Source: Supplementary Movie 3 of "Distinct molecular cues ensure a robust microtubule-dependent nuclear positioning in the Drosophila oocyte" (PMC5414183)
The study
The authors film living, dissected Drosophila egg chambers in culture to ask what forces and molecules move the oocyte nucleus, which travels from the posterior to the antero-dorsal cortex between stages 6 and 7 of oogenesis. They combine 3D imaging, laser ablation and gene knockdown.

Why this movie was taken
It is part of the description of microtubules during migration, with no ablation or knockdown mentioned. Jupiter-GFP, a microtubule-associated protein, reports microtubules; its intensity is shown as a false-colour heat map (the colours are not different markers). Left: the egg chamber image; for this analysis each image averages three confocal sections, 2 µm apart, around the equatorial plane of the nucleus. Right: a diagram of the same oocyte, divided into 12 sectors of 30° around the nucleus and then into boxes, each coloured by mean signal. Orientation is not labelled in the frames. The printed clock runs from 0 to 105 min; no scale bar is visible.

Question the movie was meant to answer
How is the microtubule signal distributed around the nucleus before and during its migration, and does that distribution change over time?

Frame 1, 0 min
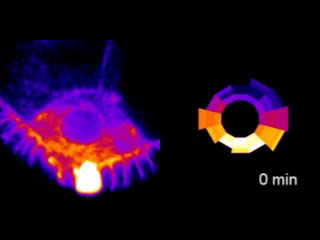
The oocyte sits at the posterior of its egg chamber, with nurse cells in front of it and columnar follicle cells wrapped behind it. The nurse cells lie on its dim side, and the follicle cells form the palisade along its opposite edge. The intensely labelled cells in that palisade are probably the posterior polar cells, so their Jupiter-GFP says nothing about the oocyte itself.

From other work, the nucleus first becomes centred in the oocyte; a signal from posterior follicle cells then triggers its migration, together with a microtubule reorganisation that does not come before it (PMC10814754). At the anterior cortex it localises Gurken signalling, which sets the dorsal side. Earlier studies proposed that microtubules growing from centrosomes behind the nucleus push it. This movie tests whether microtubule density around the nucleus is uneven, and whether it shifts as the nucleus moves.

Here the nucleus lies roughly midway between the nurse-cell border and the posterior cortex, as expected before migration, yet the array is already strongly asymmetric. Microtubules form a dense meshwork between the nucleus and the posterior cortex, while the nurse-cell side holds far fewer. The sector map agrees: highest behind the nucleus, lowest in front, and higher on one flank than the other. The round nucleus largely excludes the marker. A single time point cannot show whether it is moving, and density alone reveals neither microtubule polarity nor force.

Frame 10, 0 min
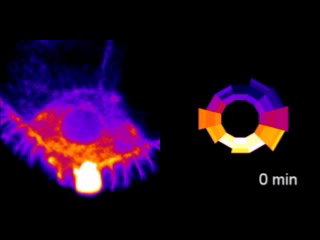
The oocyte shows no change here, because the clock is still at 0 min and these frames hold the same time point. The nucleus keeps its place, with the dense Jupiter-GFP meshwork behind it and the sparse nurse-cell side ahead, and every sector of the map keeps its value. This stillness therefore says nothing about whether the nucleus is paused or the microtubules are stable; individual microtubules typically turn over within minutes in living cells.

The posterior-rich array remains the baseline for what follows. If microtubules behind the nucleus do help push it, the posterior bias should persist as the nucleus leaves, though persistence alone would not prove pushing.

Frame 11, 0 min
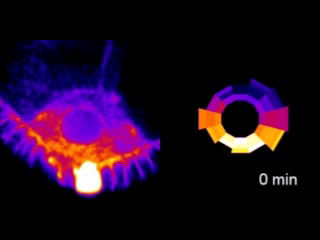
The oocyte is still at clock 0 min, so no biological time has passed: the nucleus, the posterior meshwork and all sector values are unchanged, and nothing can be inferred about movement or microtubule turnover.

The same time point does add one detail to the baseline. The nucleus is not bare on its nurse-cell side, because a thin, patchy rim of Jupiter-GFP follows its anterior edge, and the map's inner boxes there are higher than the outer ones. Some microtubules therefore probably run close to the nuclear envelope even where the array is sparse, although the outer boxes may also read low because they approach the oocyte's anterior border. The nucleus thus seems to sit within an uneven network, dense behind and thin in front, rather than having microtubules only at its back.

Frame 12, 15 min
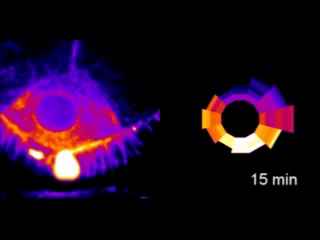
The nucleus has not begun a clear migration by 15 min and still lies roughly midway between the nurse-cell border and the posterior cortex. Nucleus, bright follicle cells and cortex have all been displaced together, so most of the apparent travel is the egg chamber shifting in culture. Measured against the polar cells, the nucleus moves less than a tenth of its diameter toward one flank; measured against the junction of the nurse-cell borders, it moves about a quarter the other way. These opposite readings point to a tilted chamber, although a rocking nucleus is also possible; from other work, the centred nucleus oscillates before migrating (PMC10814754). The microtubule-rich gap behind it keeps about the same depth.

The posterior bias persists: Jupiter-GFP is still densest behind the nucleus and sparsest toward the nurse cells. In the image the far flank and the near antero-lateral corner rise modestly, while the near flank itself stays about level, and a thin rim now outlines the nuclear envelope more completely. Microtubules may be extending around the nucleus, although a slightly different optical plane could also sharpen the rim. The stronger line along the posterior boundary is ambiguous, because oocyte cortex and apical follicle-cell microtubules meet there. Posterior enrichment thus coexists with little net displacement, so it does not by itself signal movement.

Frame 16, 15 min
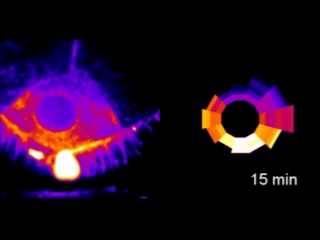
The oocyte shows no change, because the clock is still at 15 min: nucleus, meshwork and sector values are those already described, so nothing can be read about speed, pausing or microtubule turnover.

The same time point does show that the posterior meshwork is not the oocyte's only microtubule-rich region. Jupiter-GFP is also concentrated in a patch at the antero-lateral corner on the flank nearer the nucleus, with a weaker patch at the opposite corner. These lie against the cortex, separated from the nucleus by cytoplasm of intermediate signal, so they are probably cortical microtubules, perhaps anchored or nucleated there; density alone cannot distinguish these. From other work, the anterior and lateral cortex becomes a major source of microtubules after this reorganisation. The stronger signal on the nearer flank may partly reflect how close the nucleus lies to that cortex, rather than microtubules associated with the nucleus itself.

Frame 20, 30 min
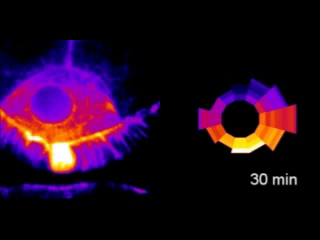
The nucleus has still barely migrated by 30 min: it shifts almost in step with the polar cells and nurse-cell border, remains roughly midway between the anterior and posterior cortex, and keeps its microtubule-rich gap behind it. What changes is the array at its sides. The nearer flank loses Jupiter-GFP as the antero-lateral cortical patch fades, while the opposite flank rises, each by roughly a fifth in the image, so the lateral bias reverses.

The nucleus remains closer to the first flank, so proximity to that cortex alone cannot explain the earlier bias. Cortical microtubules there may have disassembled or reorganised, but a small change of optical plane is a real alternative, since the bright follicle-cell body on that side also changes shape.

Behind the nucleus the image signal is essentially unchanged and remains the strongest; the lower map values there are not matched by a loss of microtubules, because the map's scale appears to shift between time points. Within this map the posterior sector peaks toward the cortex, where the outermost boxes may include boundary signal. The posterior bias is thus more persistent than the lateral one, which varies without clear nuclear movement.

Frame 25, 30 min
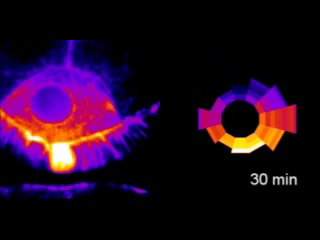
The oocyte shows no change, because the clock is still at 30 min: nucleus, microtubule array and sector values are the same, so this interval says nothing about nuclear pausing or microtubule turnover.

The same time point does help place the microtubules on the flank farther from the nucleus. Jupiter-GFP forms a compact focus against the far lateral cortex, yet the sector facing that way is strongest toward the nucleus and weakens outward. That flank's high reading therefore probably comes mainly from microtubules near the nuclear envelope and from the edge of the posterior meshwork, rather than from the cortical focus. The patchy rim along that side of the nucleus fits this. Whether these microtubules touch the envelope, or where they are nucleated, cannot be read from averaged signal.

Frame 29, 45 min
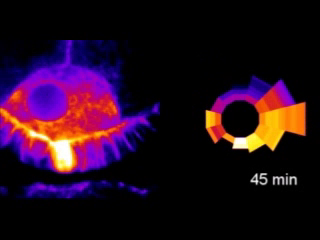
The nucleus begins to move sideways, toward the nearer flank rather than straight toward the nurse cells. It shifts by roughly a seventh of its diameter relative to the posterior follicle cells, about half that relative to the nurse-cell border, and the map's sector on that side shortens while the opposite one lengthens. Its gap to the posterior boundary narrows on the near side, as does its gap to the near antero-lateral border. This is lateral drift, perhaps early migration; the polar cells also change outline, so chamber tilt could contribute.

Microtubule signal rises on both flanks. The near flank gains most, as its cortical patch recovers, so the loss at 30 min now looks like a fluctuation or plane effect rather than lasting disassembly. The far flank and its antero-lateral neighbour gain by about a sixth, as a patchy Jupiter-GFP meshwork fills the cytoplasm the nucleus is moving away from. The array may be growing or redistributing there, although a changed optical plane could add to it. The anterior remains sparse and the posterior, little changed, remains richest.

High density on both flanks gives no simple prediction of direction.

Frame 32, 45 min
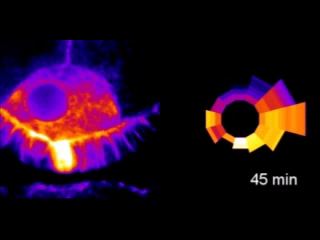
The oocyte shows no change, because the clock is still at 45 min: the nucleus, microtubule array and sector values are the same, so this interval says nothing about drift speed or microtubule turnover.

The same time point does show that the array behind the nucleus is lopsided. The sector facing the posterior reads near the top of the scale right up to the nucleus, so its peak is unlikely to come only from boundary signal. Density stays high round toward the far flank but falls in the posterolateral sector on the near flank, where the image shows a pocket of weaker Jupiter-GFP. The near-flank sector itself rises outward, suggesting that the recovered cortical patch supplies much of its signal.

That qualifies the earlier point about both flanks being dense: the nucleus has shifted toward the side with fewer microtubules close to it. This would fit pushing from the denser side, but cytoplasm crowded by the nearby cortex, or chamber tilt, could produce the same pattern.

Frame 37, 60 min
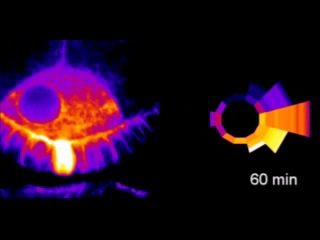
The nucleus keeps travelling sideways, now by roughly another sixth of its diameter relative to the posterior follicle cells and less relative to the nurse-cell border. With drift in the same direction over two intervals, real migration is more likely than rocking, though chamber tilt is not excluded. The nucleus closes on the near antero-lateral corner, and its gaps to the posterior boundary and to the nurse-cell border both narrow. It therefore seems to move straight across into the corner where these borders converge, rather than sliding along either at a fixed distance.

Microtubule density is now clearly higher on the trailing side: Jupiter-GFP rises on the far flank, especially beside the envelope, where a bright rim appears, and falls along the near flank as its cortical patch dims. This fits pushing from behind, but microtubules could equally fill the space the nucleus vacates, with fewer fitting ahead.

The map's fall directly behind the nucleus should not be read as lost microtubules, because the image there is nearly unchanged; the map appears rescaled between time points, and its sectors now cross different cytoplasm. Comparisons between sectors at one time are safer than comparisons of one sector over time.

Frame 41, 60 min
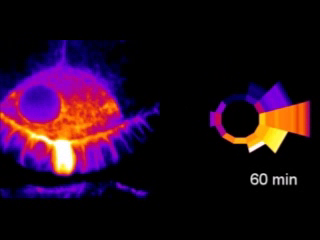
The oocyte shows no change, because the clock is still at 60 min: the nucleus, microtubule array and sector values are the same, so this interval adds nothing about migration speed or microtubule turnover.

The same time point does help weigh the idea that microtubules merely fill space the nucleus vacates. The trailing meshwork reaches from the nuclear envelope almost to the far lateral cortex, and that long sector stays fairly even until it drops at its outer end. It extends well beyond the fraction of a diameter the nucleus has moved, so filling its wake cannot explain the whole array, though it may explain the part beside the envelope. The density is not uniform, however: a pocket near the far posterolateral corner is poor in Jupiter-GFP. The map's very highest box points toward the polar cells, so its value probably includes boundary or polar-cell signal. The trailing bias does not depend on that box.

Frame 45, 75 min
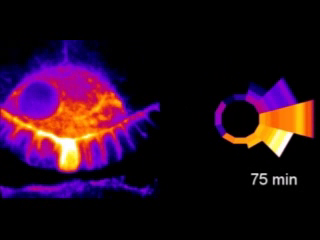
The nucleus continues toward the near antero-lateral side, by roughly another seventh of its diameter relative to the posterior follicle cells but less against the nurse-cell border. A third interval in the same direction strengthens the case for migration, although the differing references mean chamber deformation or tilt still contributes. Its gaps to the posterior boundary and the nurse-cell border each narrow slightly more, as expected if it is advancing into the corner between them.

The trailing bias persists, and the signal close ahead of the nucleus changes little apart from a fall toward the near posterolateral side. Within the trailing array, Jupiter-GFP is redistributed: the rim beside the envelope dims, while a bright strand appears toward the far antero-lateral cortex, giving that flank's sector an outer peak. Microtubules may be bundling or growing from that cortex, or a bundle may have entered the optical plane. Trailing density therefore need not come only from microtubules nucleated at the nucleus.

The map's highest box has moved to the next sector, following the polar cells' changed bearing from the nucleus, which supports their contribution to that peak.

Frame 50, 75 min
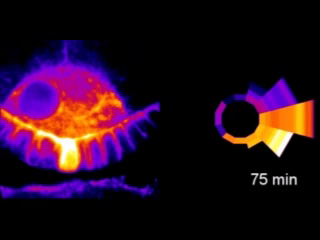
The oocyte shows no change, because the clock is still at 75 min: the nucleus, microtubule array and sector values are the same, so this interval adds nothing about migration speed or microtubule turnover.

The same time point does allow a fairer comparison of the two sides of the nucleus. Ahead, it lies so close to the cortex that each sector holds about one box, while the trailing sectors run deep into the cytoplasm. Yet the boxes touching the nucleus differ too: Jupiter-GFP is high in those facing the far flank and low in those facing the near flank and the nurse cells. The trailing bias is therefore not just a product of longer sectors. The box facing the far flank is the best evidence, because it lies well away from the bright posterior boundary, whereas the narrow gap behind the nucleus may pick up boundary signal. Crowding against the cortex could still limit microtubules ahead.

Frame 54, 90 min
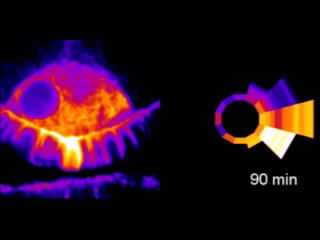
The nucleus slows. It gains only about a twelfth of its diameter on the posterior follicle cells and less on the nurse-cell border, compared with about a seventh in the previous interval. The far cortex also shifts outward, so chamber deformation could account for part of this. Only narrow bands of cytoplasm now separate it from the posterior boundary and the near antero-lateral border, so it may be resisted there, or be between bouts of movement.

The trailing array nevertheless stays dense and strengthens beside the nucleus and at the far cortex, so its density does not set speed in a simple way. The single strand of 75 min gives way to a broad Jupiter-GFP meshwork reaching the far antero-lateral cortex, and the rim on the trailing envelope returns, making its earlier dimming look transient or plane-dependent. The far-flank sector is now high beside the nucleus and at the cortex, with a dip where microtubule-poor anterior cytoplasm reaches in. This suggests perinuclear and cortical populations, though not where either is nucleated.

The sector toward the polar cells is high even near the nucleus, so boundary signal alone is unlikely to explain it. Ahead, signal recovers slightly but stays lower.

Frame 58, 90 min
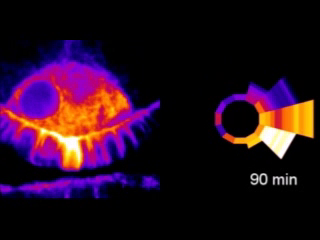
The oocyte shows no change, because the clock is still at 90 min: the nucleus, microtubule array and sector values are the same, so this interval cannot show whether the slowing continues.

The same time point does show how the trailing microtubules meet the nucleus. The Jupiter-GFP rim follows the trailing envelope, then continues beyond it as a thin strand toward the anterior. Some of these microtubules therefore probably run along the side of the nucleus, rather than all ending on it. The nucleus stays nearly round, with no obvious dent on its trailing side. Indentations of the oocyte nucleus are an attractive sign of microtubule pushing, but another film of this study, with the envelope labelled, is captioned as showing that the deformation is not aligned with the nucleus's actual displacement. The lack of a dent here therefore says little for or against pushing, since force may also be spread over many microtubules, and averaging three sections could hide a small dent.

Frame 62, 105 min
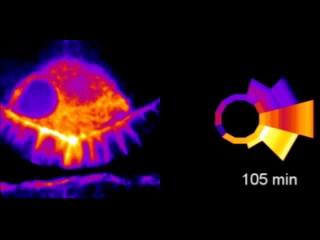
The nucleus now nearly stalls. It gains only a few hundredths of its diameter on the posterior follicle cells, too little to separate from deformation, since the nurse-cell border becomes more peaked. It lies in the near antero-lateral corner, with narrow bands of cytoplasm between it and both the posterior boundary and the nurse-cell border. Its side facing the nurse-cell border looks flattened, perhaps because it is confined there, though a tilted section could do the same. The movie ends without showing whether it has docked.

The trailing bias persists with no clear loss. In the image, Jupiter-GFP holds or rises along the far flank, including its middle, and toward the polar cells; the lower far-flank map values probably reflect rescaling, since the map's scale appears to shift between time points. Signal also rises in the anterior cytoplasm, which nevertheless stays poorer than the trailing array. The trailing meshwork looks more streaked and partly fills a poor wedge near the far posterior cortex, so microtubules are probably rearranging while the nucleus barely moves. The sector toward the polar cells peaks beside the nucleus as those cells dim, supporting a real perinuclear contribution.

Across the movie, the bias begins posterior and becomes trailing as the nucleus moves sideways. This is compatible with pushing, but does not demonstrate it.

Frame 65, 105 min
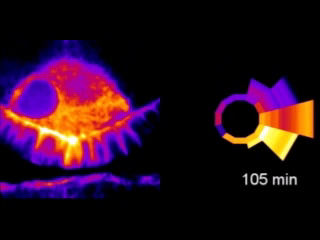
The oocyte shows no change, because the clock is still at 105 min: the nucleus, microtubule array and sector values are the same, so this cannot show whether the nucleus has docked or only paused.

The same time point does refine how the nucleus sits at the near cortex. A thin layer of cytoplasm still separates them in this plane, and it holds a small Jupiter-GFP focus, matching the near-flank box that reads above its neighbours. Some microtubules therefore remain ahead of the nucleus, probably cortical, where they could resist or anchor it; density cannot tell which. The nuclear side facing that cortex is flatter, whereas the trailing side stays convex with no clear dent. This supports confinement as the cause of its less round shape, though averaging three sections could contribute. The final arrangement is thus strongly trailing-biased, but not free of microtubules in front.

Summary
The oocyte keeps an uneven microtubule network around its nucleus, and the dense side changes as the nucleus moves. From 0 to 30 min the nucleus stays roughly midway between the nurse-cell border and the posterior cortex, with little net displacement, as expected of a centred nucleus before migration (PMC10814754). Jupiter-GFP is densest between it and the posterior cortex and sparse toward the nurse cells, while the flanks fluctuate. By 45 min the nucleus edges toward one flank and a meshwork strengthens on the other. It keeps travelling sideways through 75 min, closing on both the posterior boundary and the nurse-cell border as they converge, slows by 90 min and nearly stalls in the antero-lateral corner by 105 min. Between 15 and 105 min it shifts by over half its diameter relative to the polar cells but only about a quarter relative to the nurse-cell border, so chamber deformation or tilt contributes. The trailing array stays dense as the nucleus slows, so density does not simply set speed. From other work, microtubules mainly push this nucleus (PMC10814754); the movie fits that without showing force, polarity or docking.

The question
The microtubule signal is unequal before and during migration, and its distribution changes. At 0–15 min the posterior-facing sectors are highest, the nurse-cell side lowest and the flanks intermediate. Far-flank signal rises from 15 to 60 min and then stays high. At 60–105 min density runs from that flank round to the posterior, with less ahead of the nucleus; the 75 min frame shows this clearly, and the bias is still present at 105 min. The map's scale appears to shift between time points, so it compares sectors at one time better than one sector over time. The movie answers the descriptive question clearly for this oocyte, but only partly in general: it is one chamber, near one plane, with bright boundary signal and sectors that change length. It does not show that the bias causes movement.

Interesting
First, the anterior cytoplasm and a far posterolateral pocket remain poorer in microtubules than the adjoining dense array (75–105 min), although the anterior signal rises by the end. Organelles might exclude them, or nucleation might be local. The pattern is fairly certain, its cause is not; 3D imaging with organelle and minus-end markers would test it.

Second, the far antero-lateral cortex carries a focus, then a strand at 75 min and a meshwork at 90 min. It could be a cortical source feeding the trailing array. I am moderately sure of the enrichment but unsure of its origin; EB1 comet tracking, or regrowth after depolymerisation, would show where microtubules start.

Third, Jupiter-GFP in the presumed polar cells falls strongly by 105 min and their outline changes, while much oocyte signal is maintained or rises. Uniform bleaching alone is therefore unlikely, but the cells may have left the plane or remodelled their microtubules. The dimming is clear, though display saturation hides when it began, and its cause is uncertain; a polar-cell marker, full z-stacks and a bleaching control would separate these.

